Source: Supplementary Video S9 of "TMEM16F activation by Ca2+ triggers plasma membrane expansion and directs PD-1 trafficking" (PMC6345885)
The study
The authors raise cytoplasmic calcium in Jurkat T cells, a human T cell line, with the calcium ionophore ionomycin. They ask how the plasma membrane and its proteins respond, and whether this depends on TMEM16F, a calcium-gated ion channel and phospholipid scramblase, by comparing wild-type cells with cells lacking it.

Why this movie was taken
It follows the T cell co-receptor PD-1 in live wild-type cells (TMEM16F present). The cells over-express PD-1 fused to mCherry, so the single greyscale channel shows where PD-1-mCherry is; brighter means more of it. Imaged at 37 °C by structured illumination microscopy (SR-SIM). Single panel, with one whole cell in view and parts of others. Ionomycin was added at the edge of the coverslip 10 s before the video starts. The printed clock runs from 0 to 270 s over 55 frames, about 5 s apart. The video legend gives the scale bar as 10 µm, but the related figure gives 5 µm, so the scale is uncertain.

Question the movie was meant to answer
Does the distribution of PD-1-mCherry change after ionomycin in wild-type cells, and if so how, where and when?

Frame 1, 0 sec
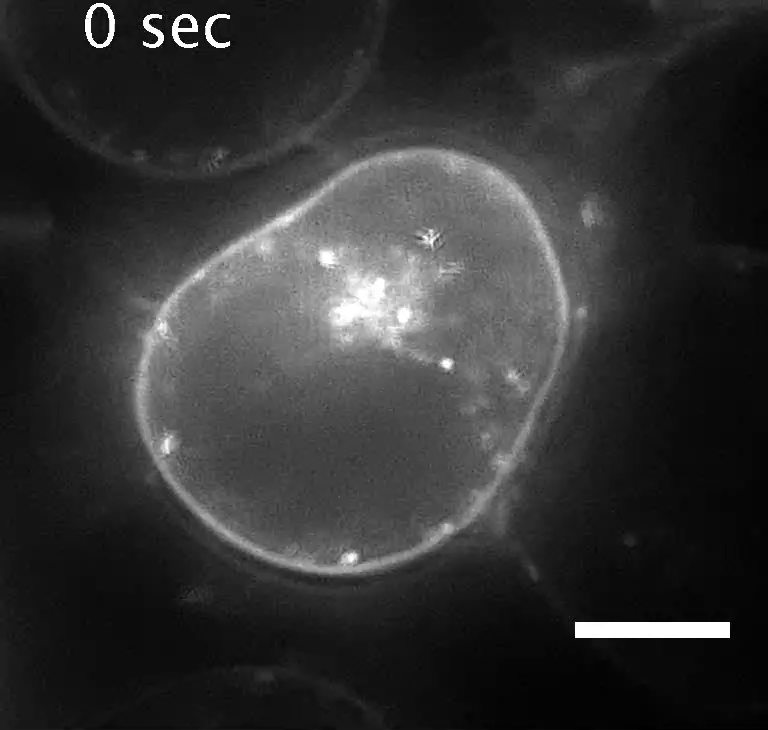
This Jurkat T cell carries PD-1, an inhibitory co-receptor that spans the plasma membrane once and, when bound by its ligands, recruits phosphatases that dampen T cell receptor signalling. How much PD-1 sits on the surface depends on delivery from the Golgi, endocytosis, recycling and shedding. Ionomycin will let calcium into the cytoplasm, which in wild-type cells can open TMEM16F; this scramblase moves phosphatidylserine to the outer leaflet and passes ions. The experiment asks whether PD-1 then stays put, clusters, is internalised or leaves the cell.

For now the cell looks close to rest. PD-1-mCherry forms a thin, nearly continuous rim along a smooth plasma membrane, with no large patches or blebs. A second pool fills a bright cluster beside the large dim region that is probably the nucleus, fitting Golgi and recycling endosomes, perhaps enlarged by over-expression. Separate puncta in the cytoplasm and just beneath the membrane are probably transport vesicles or endosomes; the star-shaped ones may have moved during the SIM exposures. Neighbouring cells show fainter rims, so expression varies.

Ionomycin was added 10 s ago at the coverslip edge and may not have reached this cell; calcium itself is not reported here.

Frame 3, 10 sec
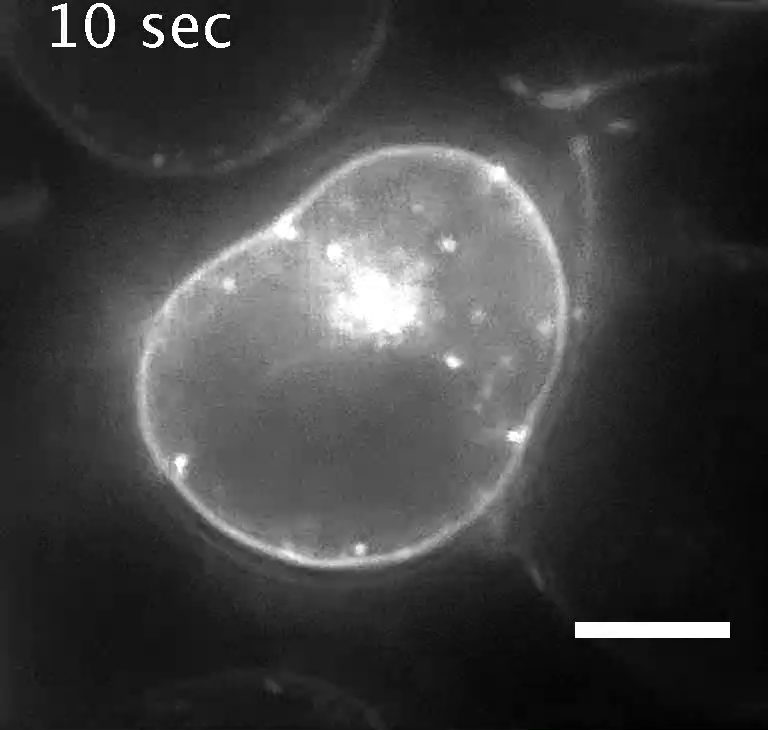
PD-1 is beginning to concentrate at a few points on the cell edge, while most of the plasma membrane keeps its smooth, continuous PD-1 rim. Two spots build up over successive frames: one where the outline bends inward, which brightens by 5 s and more by 10 s, and one on the opposite shoulder, first a tiny outward bump and then a bright dot. A third punctum, near the nuclear side, lies just inside the membrane at 5 s and against it at 10 s. Rising calcium could be driving vesicle docking or local membrane folding, but ordinary trafficking would look similar; no punctum is seen spreading into the rim, so fusion is not shown.

The perinuclear pool looks brighter and fuller, but the rim, cytoplasm and nuclear region brighten with it, by roughly 15–30%, so this does not show PD-1 gathering there; processes also appear outside the cell, which suggests a focus shift. There is no blebbing or broad loss of surface PD-1 yet.

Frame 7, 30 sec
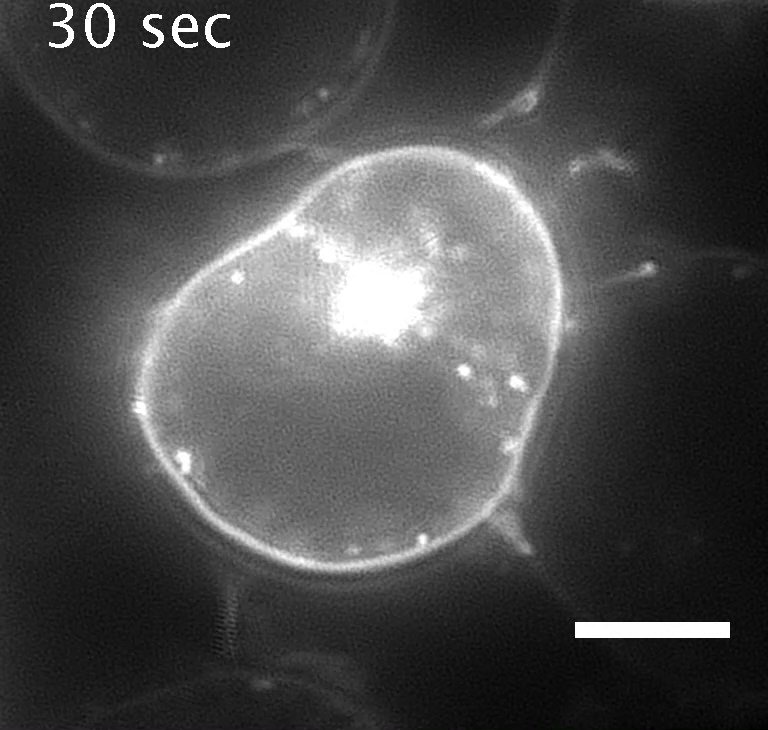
The cell still keeps PD-1 over its whole surface: the plasma membrane remains smooth, its PD-1 rim is unbroken, and neither blebs nor internalised patches appear. The edge spots noted at 10 s have not grown into lasting clusters. The shoulder dot shrinks by 15 s and leaves a broader, slightly brighter stretch of rim, as expected if a vesicle fused and its PD-1 diffused sideways, though a spot leaving the focal plane could look similar. The spot at the indentation weakens and now sits just inside the membrane, while a new one appears on the nuclear side.

Other puncta keep shifting between the perinuclear pool and the edge, so vesicle traffic probably continues. The pool looks larger, but the rim, nuclear region and cytoplasm all brighten together by about 15%, so this is a change across the whole cell, probably from focus or imaging, and not evidence of PD-1 moving between compartments. Thin processes around the cell move and become more visible, with a short one now prominent at its base; their origin is uncertain. If calcium has risen, surface PD-1 has not yet visibly responded.

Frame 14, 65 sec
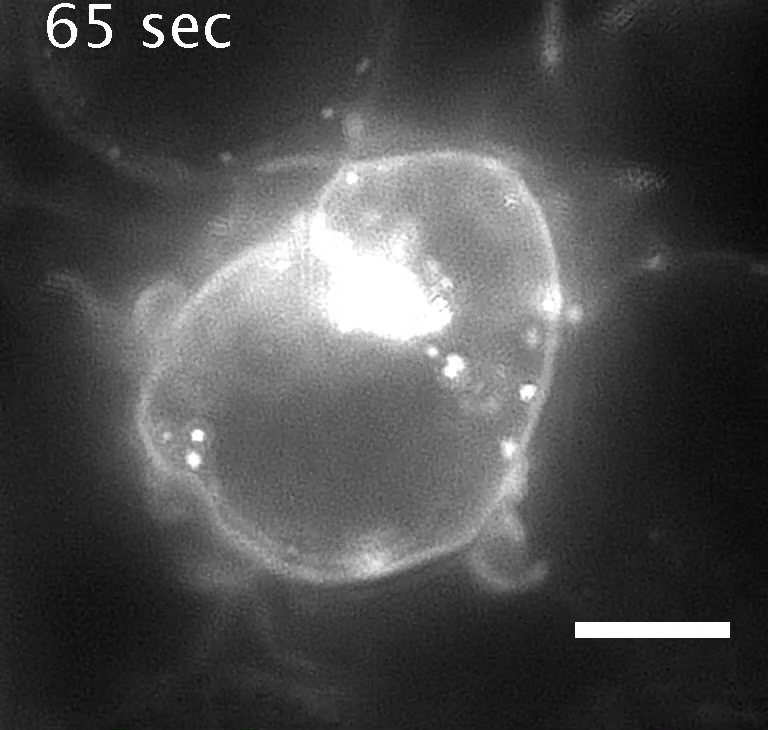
The plasma membrane is now losing its smooth shape, the first clear response after ionomycin. Until 40 s the PD-1 rim stays even; from about 50 s small bumps appear on the flank and near the process at the cell's base, and the indentation sharpens into a cleft. Between 60 and 65 s the change accelerates: thin PD-1-lined loops and folds bulge outward at several places. PD-1 is therefore carried in the protruding membrane. In other work, calcium acting through TMEM16F opened reserve membrane in Jurkat and other cells, expanding the surface by more than half, and fusing recycling endosomes could not supply that area (PMC8371123). Such membrane, with a loosened actin cortex, could feed these loops; neither is reported here.

The main rim also dims. Its contrast falls by about a fifth along the smooth flank and by about half around the whole edge, where folds blur it. Neighbours' rims and the nuclear region barely dim, so bleaching is not the main cause, and spread of PD-1 into the new folds is likely. The perinuclear pool extends to the cleft and puncta gather along its flank, while others persist near the surface, so neither wholesale vesicle fusion nor bulk internalisation is evident. No loop has visibly detached.

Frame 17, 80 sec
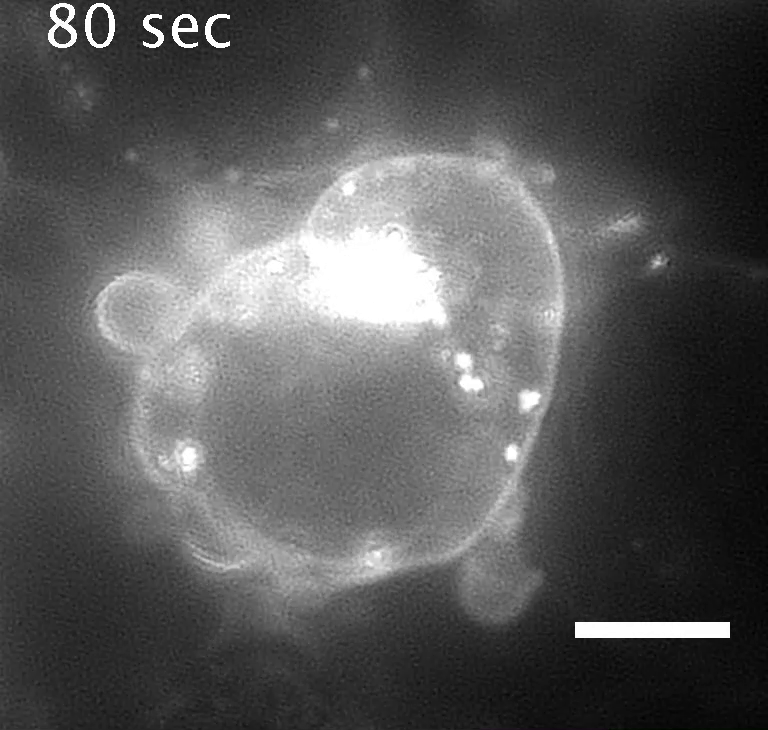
The cell is now blebbing, as loops seen at 65 s swell into rounded protrusions. The flank loop widens by about half within 5 s, to roughly a sixth of the cell's width, then rounds further with little extra growth. PD-1 lines this bleb at least as brightly as the nearby cell rim, so it is not excluded from the protruding membrane. The loop near the cell's base extends further outward, and a fold lifts along the lower flank.

Cytoplasmic pressure probably pushes out membrane that has lost its hold on the actin cortex. Calcium can promote this by activating phospholipase C, which depletes PIP2, or calpain; ion flow and scrambling through TMEM16F may add to it. The rim still crossing the flank bleb's base suggests that its neck lies outside the focal plane; detachment is not shown.

Just inside the rim beneath this bleb, a hazy round PD-1 patch appears by 75 s; it could be a bleb on the upper or lower surface or membrane taken up. Several thin processes fade, perhaps retracting or leaving focus. The perinuclear pool and many puncta persist. Two flank puncta become one bright spot, through fusion or overlap, and there is no clear bulk internalisation.

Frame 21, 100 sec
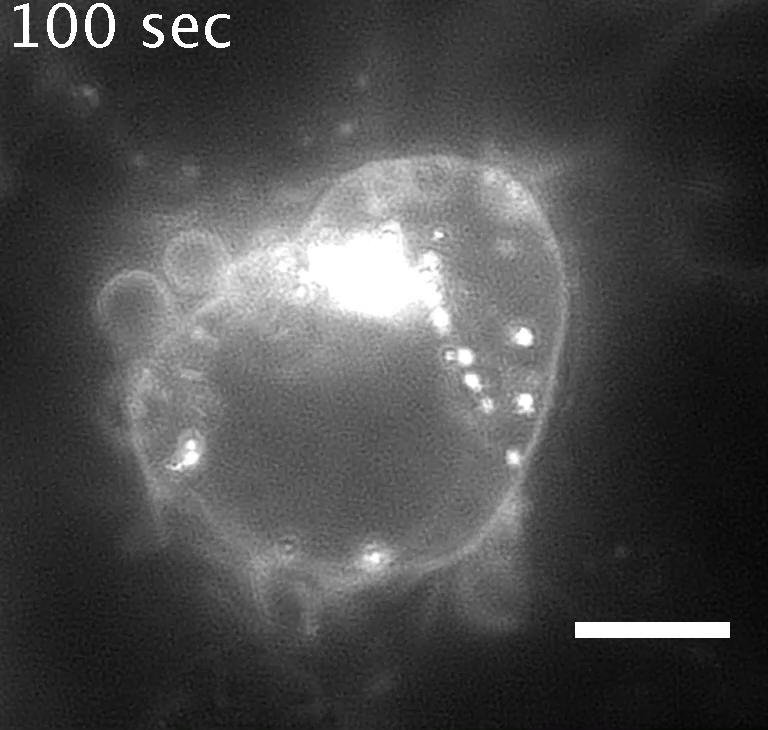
The cell keeps blebbing while its existing blebs change shape, so PD-1-bearing membrane is still being remodelled. Beside the first flank bleb, a diffuse bulge sharpens from 85 s into a second round, PD-1-lined bleb; it probably grew partly outside the focal plane. The first bleb has stopped expanding: it narrows towards its base by 90 s, and its PD-1 outline loses more than half its contrast between 90 and 100 s with little change in size. It may be tilting, drifting out of plane or losing its link to the cell. Its base is unclear, so release is not shown.

The lower-flank fold disappears by 90 s, and the nearby edge becomes more angular. A new protrusion forms under the cell by 95–100 s, suggesting local changes in membrane–cortex attachment rather than uniform swelling.

PD-1 still follows the main rim, but the rim keeps thinning: even along the smooth flank, which carries no bleb, its contrast falls by about a third from 80 to 100 s, more than the nuclear region dims. The perinuclear pool persists, and several puncta line the nuclear region. The close pair there separates, another punctum appears near the opposite flank by 85 s, and a hazy patch forms beneath the shoulder by 100 s. Neither wholesale exocytosis nor bulk PD-1 uptake is evident.

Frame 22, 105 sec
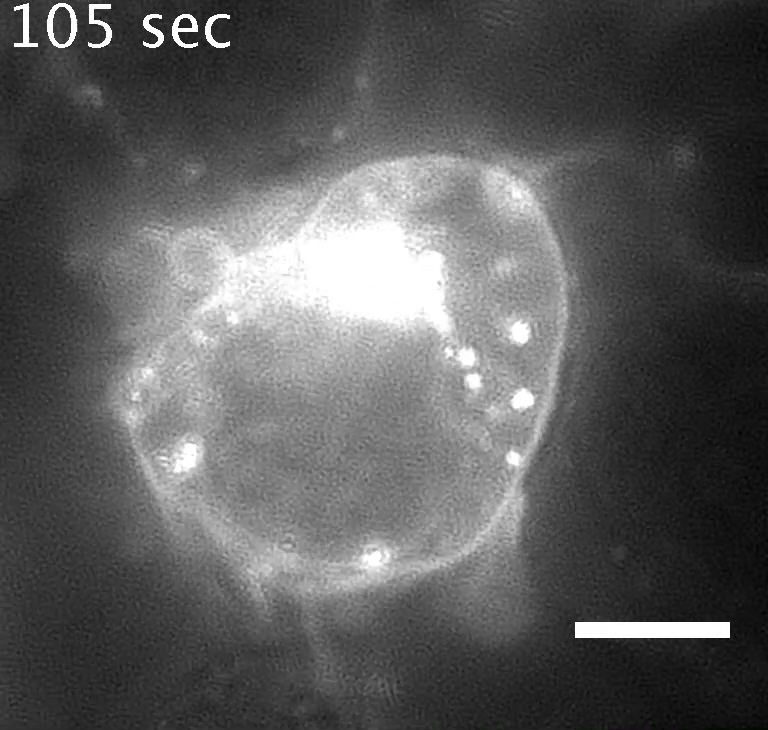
The cell's main surface still holds PD-1 in a sharp, continuous rim, but its blebs have abruptly lost definition. The first flank bleb, outlined at 100 s though already fading, has no ring and leaves only diffuse haze; the bleb near the base becomes a featureless round haze. The first bleb's neighbour keeps a blurred outline of unchanged size.

Active retraction seems unlikely for the first bleb: bleb retraction in other cells takes one to two minutes (PMC4632591), not 5 s. A focus shift probably contributes, because the nuclear region brightens by about a third, some internal puncta blur and thin processes reappear around the cell. It does not easily explain everything, since the opposite rim stays as sharp as before and the neighbouring bleb keeps its outline. Detachment, rupture or a swing out of plane all remain possible, and none is seen.

The small protrusion under the cell also gives way to a thin strand, with the same ambiguity. The perinuclear pool looks larger and some puncta near the nucleus fade while others appear by the flank. With this shift, that is not evidence of exocytosis or PD-1 uptake.

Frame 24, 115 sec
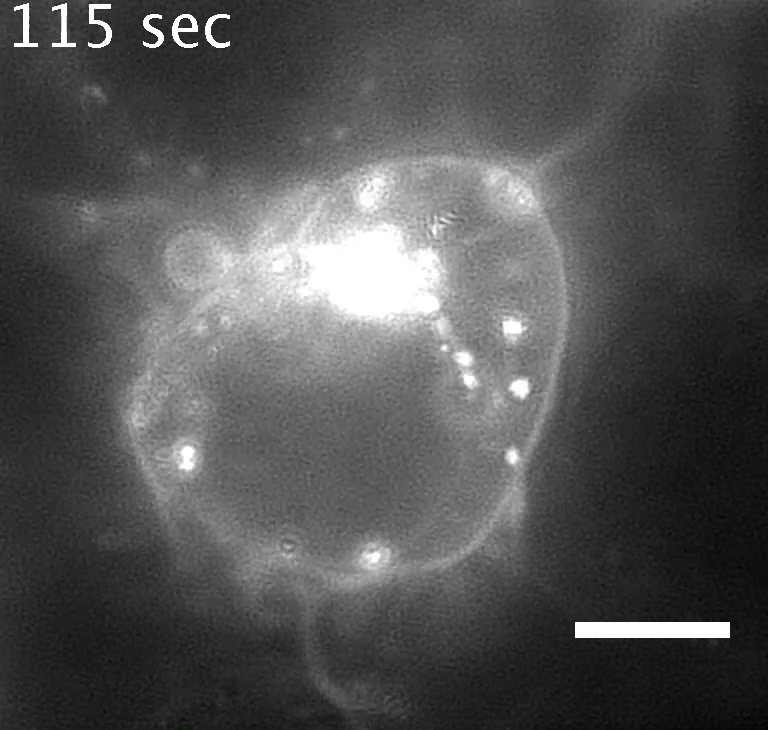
The cell keeps one PD-1-lined flank bleb but has probably lost others from its edge. The neighbour of the first bleb, blurred at 105 s, forms a complete ring again by 110 s and keeps about the same size at 115 s. Puncta on the opposite flank also regain their sharpness, so focus has largely recovered; yet the first bleb does not return and its haze weakens. It has therefore probably collapsed, detached or swung out of plane rather than merely blurred.

The bleb near the base follows a similar course. Its round haze shifts by about half its width by 110 s and lies further from the cell edge, then fades by 115 s. This suits a bleb floating off or tilting away on a thin neck, but no gap or release is seen.

PD-1 still lines the main surface, with the rim back near its 100 s strength after the brief brightening. The perinuclear pool shrinks, mainly toward the blebbing side, exposing a separate punctum. Export of PD-1 could do this, but general dimming and less out-of-focus haze could too. The main puncta near the nucleus and opposite flank persist, so wholesale vesicle fusion remains unsupported. The curved process at the base becomes traceable further, whether by movement, growth or entry into focus.

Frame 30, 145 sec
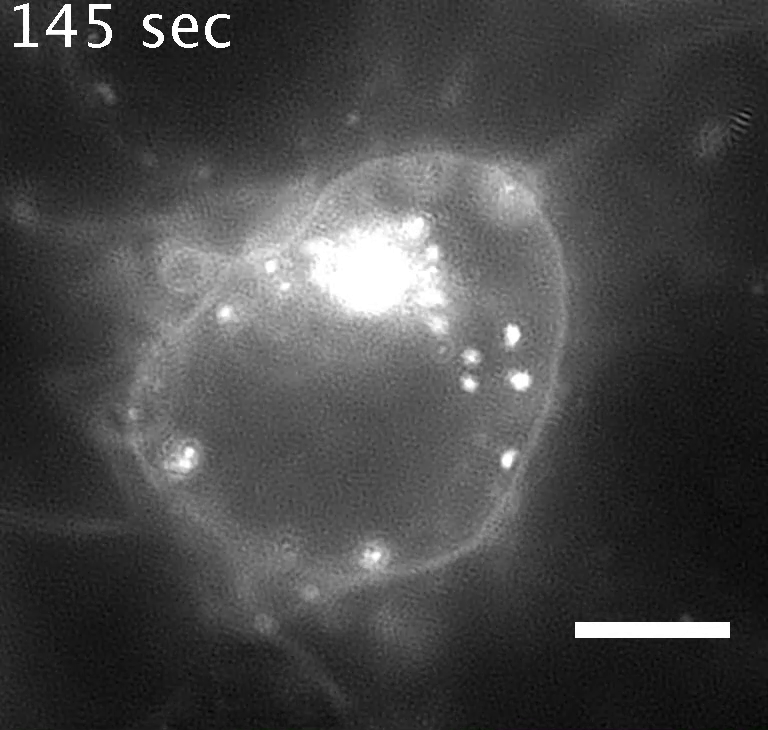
A round, PD-1-lined body now lies free of the cell edge, the strongest sign so far that blebbed membrane is leaving the cell. It appears at 130 s with a clear gap and no visible neck, about a fifth of the cell's width. Its size matches the bleb at the cell's base, and it lies where that bleb's haze was at 110 s, so it is probably the same membrane back in focus. It then slides along the cell by more than half its width in 10 s and blurs, as a loose vesicle would; a long tether out of plane cannot be excluded, and pinching-off itself is not seen.

The neighbour bleb on the flank shrinks by about a fifth between 120 and 145 s, consistent with slow retraction.

PD-1 traffic continues inside. One punctum near the plasma membrane travels inward and by 130 s settles against the perinuclear pool, as expected for dynein-driven transport toward the centrosome. Another leaves the chain beside the nucleus from 120 s and moves toward the flank, then is lost by 140 s; it could have fused, left focus or merged with a neighbour. This two-way traffic suggests that microtubule tracks still work.

PD-1 still rims the main surface. The perinuclear pool contracts and resolves into puncta at its edge, but general dimming could contribute.

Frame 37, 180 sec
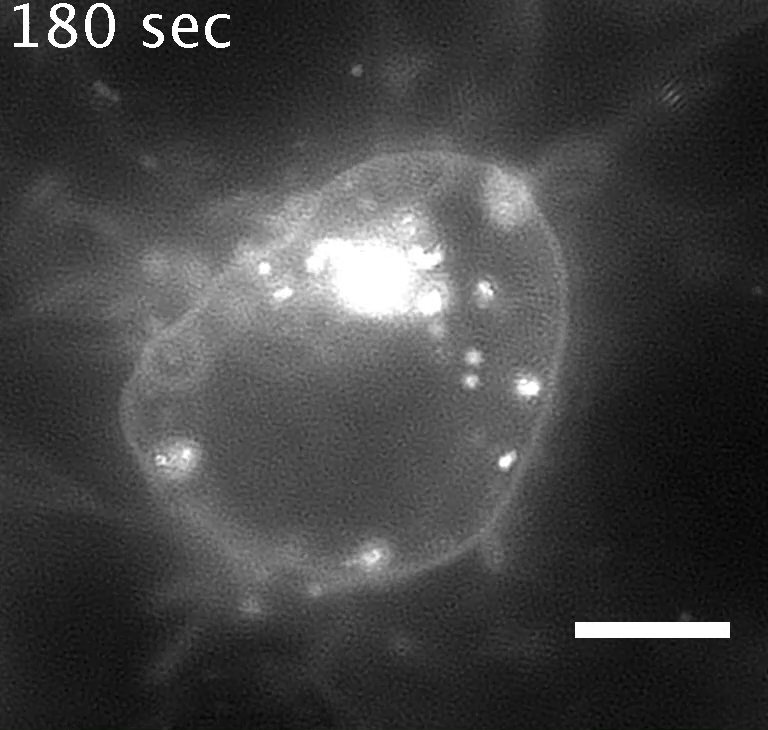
The cell is drawing in its remaining flank bleb. The neighbour bleb keeps shrinking, to roughly half its 115 s diameter by 165–175 s, while its PD-1 ring becomes brighter and sharper at 150–160 s. A ring that sharpens as it narrows is not simply losing focus, and the pace of about a minute fits retraction by a rebuilt cortex, which takes one to two minutes in other cells (PMC4632591). PD-1 may be concentrating as the membrane area falls. By 165–175 s a small round remnant lies further out among paler folds, so constriction into a vesicle is also possible; release is not shown.

Other round PD-1-bearing structures overlie or lie inside the cell body. On the blebbing flank, a haze from 155–160 s resolves by 180 s into a faint ring just inside the rim. It could be a vacuole formed by uptake, or a bleb on the upper or lower surface seen in projection; one plane cannot separate these. The patch beneath the opposite shoulder becomes brighter and more compact, with the same ambiguity.

Inside, a punctum beneath the rim moves toward the perinuclear pool between 155 and 170 s, and one on the opposite flank also moves inward, so directed transport probably continues. PD-1 still lines the main surface, though more dimly, so bulk internalisation remains unproven.

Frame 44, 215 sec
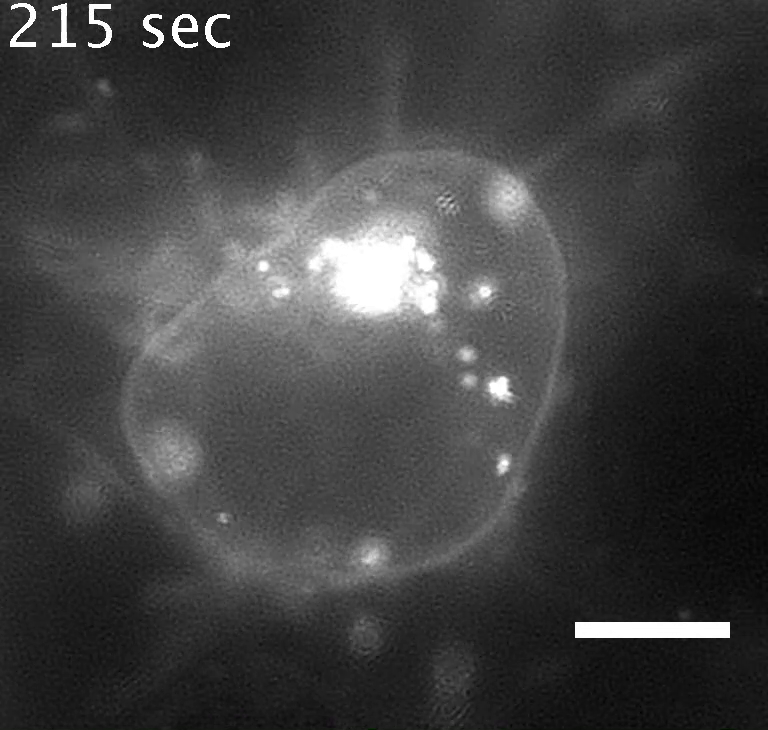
The cell body has a smooth, round outline again, but its surroundings are not quiet: thin PD-1-bearing processes and haze fringe it, densest on the flank that blebbed. Rebuilding of the actin cortex could restore the contour, while the fringe is probably membrane still drawn out of, or shed from, the surface.

The faint ring noted at 180 s is lost from about 185 s, but a rounded patch lies at the same place by 210–215 s. On the nuclear side, the spot left by two puncta spreads into a round patch about a tenth of the cell's width. Either could be a vacuole or swollen endosome moving through focus, or a bleb above or below the cell body, so some PD-1 uptake stays possible.

Outside, a round PD-1-bearing body appears beneath the cell at 185 s and stays in place; by 215 s two more hazy bodies lie around the cell. They could be shed vesicles or blebs attached out of plane, because no pinching-off is seen.

A bright punctum holds beneath the opposite flank until 210 s, then jumps inward beside the paired puncta by 215 s, fitting microtubule-motor transport. The perinuclear pool and a dim, continuous PD-1 rim persist, so surface PD-1 is neither completely shed nor clearly internalised in bulk.

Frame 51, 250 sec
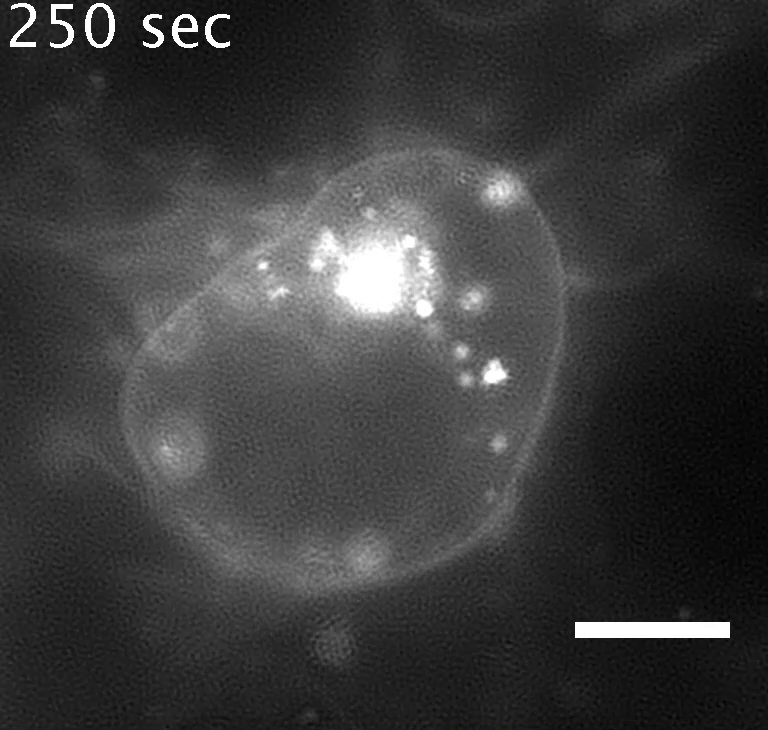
The cell can still bleb: a PD-1-lined bleb comes into view on the flank where the earlier ones formed, so the smoother outline at 215 s did not mark the end of blebbing. It is faint at 220 s, sharply outlined at 225 s, rounder and blurred at 230 s, then haze by 245 s. Its recurrence there suggests lasting weak attachment between membrane and cortex, but an older bleb crossing the focal plane would look similar.

The PD-1-bearing bodies outside behave differently from one another. The one beneath the cell stays within about half its own width of one place, although a free micrometre-sized vesicle should diffuse much further in half a minute; it is probably tethered by a thin process or stuck to the coverslip. Its companion wanders several widths, toward the cell and away again, and blurs, which suits a looser vesicle. No release is seen.

Inside, the perinuclear pool looks more compact, with clearer puncta at its margin. The paired puncta hold position, and the flank punctum dims and shifts inward at 250 s. Rounded patches persist beneath the rim on the blebbing flank, the nuclear side and the shoulder, as endosomes, vacuoles or overlying blebs. The main surface keeps its dim PD-1 rim, without clear bulk uptake.

